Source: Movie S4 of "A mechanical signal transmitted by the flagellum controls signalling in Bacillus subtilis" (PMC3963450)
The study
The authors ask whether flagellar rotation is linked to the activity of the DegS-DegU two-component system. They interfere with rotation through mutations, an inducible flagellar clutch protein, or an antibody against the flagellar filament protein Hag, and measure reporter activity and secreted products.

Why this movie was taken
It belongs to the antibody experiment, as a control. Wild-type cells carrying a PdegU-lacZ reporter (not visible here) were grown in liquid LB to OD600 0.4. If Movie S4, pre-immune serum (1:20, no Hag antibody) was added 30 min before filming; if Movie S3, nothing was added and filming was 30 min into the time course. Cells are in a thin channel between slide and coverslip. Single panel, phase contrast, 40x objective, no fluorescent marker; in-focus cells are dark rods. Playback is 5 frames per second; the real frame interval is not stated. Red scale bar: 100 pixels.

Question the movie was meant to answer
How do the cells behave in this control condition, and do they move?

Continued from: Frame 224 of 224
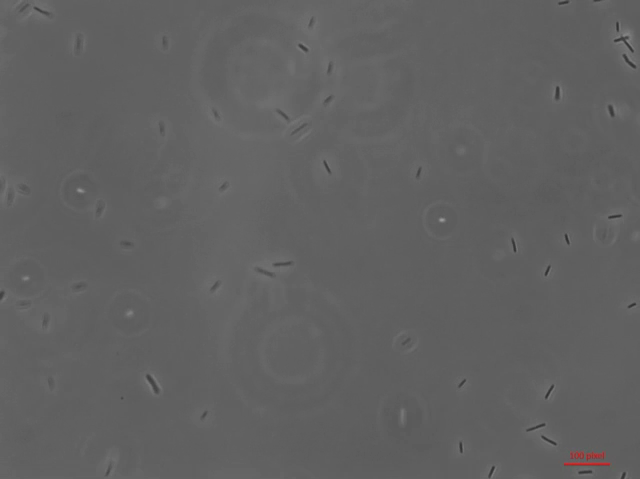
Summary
*B. subtilis* swims when proton-driven motors turn helical Hag filaments. The bundled filaments push the body forward while it counter-rotates. Filaments are invisible here, so body movement is the evidence. Times are frame numbers because the real interval is not stated.

By frame 15, single cells ran along their own axes in different, even opposite, directions, ruling out flow as the main cause. Traced cells gained about half a short body length per frame, and this median stayed nearly constant to the end. From 15 to 43 some runs covered seven to ten body lengths. Cells often swam through depth, passing from dark to bright or turning end-on. Sharp reorientations were rare: one short cell turned back (about 30–42), and one rod stopped and turned in place (about 13–43), then swam off. Encounters nearly all resolved within a few frames; the last cluster, at 224, was unresolved.

A V-shaped pair, probably unseparated sisters, swam in already joined before 43 and opened and closed regularly until it blurred around 105–135. A very long bent cell flipped its apparent curve repeatedly (132–178). One end-on cell stayed within about a short cell length throughout, and a long rod at the upper-left edge crept only about two lengths from about 156 to the end.

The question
In this control, most traceable cells swim actively, independently and without lasting clumping. The movie answers that clearly. Divergent runs at 1–15, long runs at 15–43 and 190–217, and continued swimming at 217–224 are the best evidence; partings at 98–111 and 123–151 show that meetings do not trap cells. Rotation is inferred from propulsion and rolling, not seen directly.

The companion movies supply the contrast. With anti-Hag antibody (Movie S2) most cells sit in small clumps and move only about one twentieth as far per frame; untreated cells (S1, S3) move at about the pace seen here. So pre-immune serum, if present, caused no obvious slowing, provided the real frame intervals were equal. No movie shows how DegS-DegU responds, or absolute speed.

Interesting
1. The V-shaped pair travelled arms leading, hinge trailing, and opened and closed about every six frames (43–98). Incompletely separated sisters probably formed a fairly stiff V that rolled; if each closing is an edge-on view, one roll took about twelve frames. I am fairly confident, because the beat is regular; some flexing remains possible. Membrane and filament dyes with fast imaging would show the septum and each bundle.

2. The very long cell's bend switched sides repeatedly, returning about every two frames at first (132–141) and about every three later (142–172). This could report body counter-rotation. I am fairly confident of rolling, but not of its rate, since the cycle is close to the sampling limit and could be aliased. High-speed filming with known timing, with and without graded anti-Hag antibody, would test whether it tracks motor load.

3. A few cells did not make headway. The end-on cell wandered less than one short cell length, while a tiny particle nearby wandered about two; it may be attached to glass or nonmotile. The long rod at the upper left swung its axis widely, perhaps with uncoordinated bundles. The rod that stopped and restarted shows that a halt need not mean lost motility. Confidence in these causes is low. Focal stacks, filament staining and a *hag* promoter reporter could distinguish them.

4. Nearly all clearly curving paths bent counterclockwise as viewed. Near-surface counter-rotation of body and bundle makes flagellated bacteria circle with one handedness (PMC4438609), so many of these cells probably swam close to one glass face. Imaging each face in turn would test this: the turn should reverse.

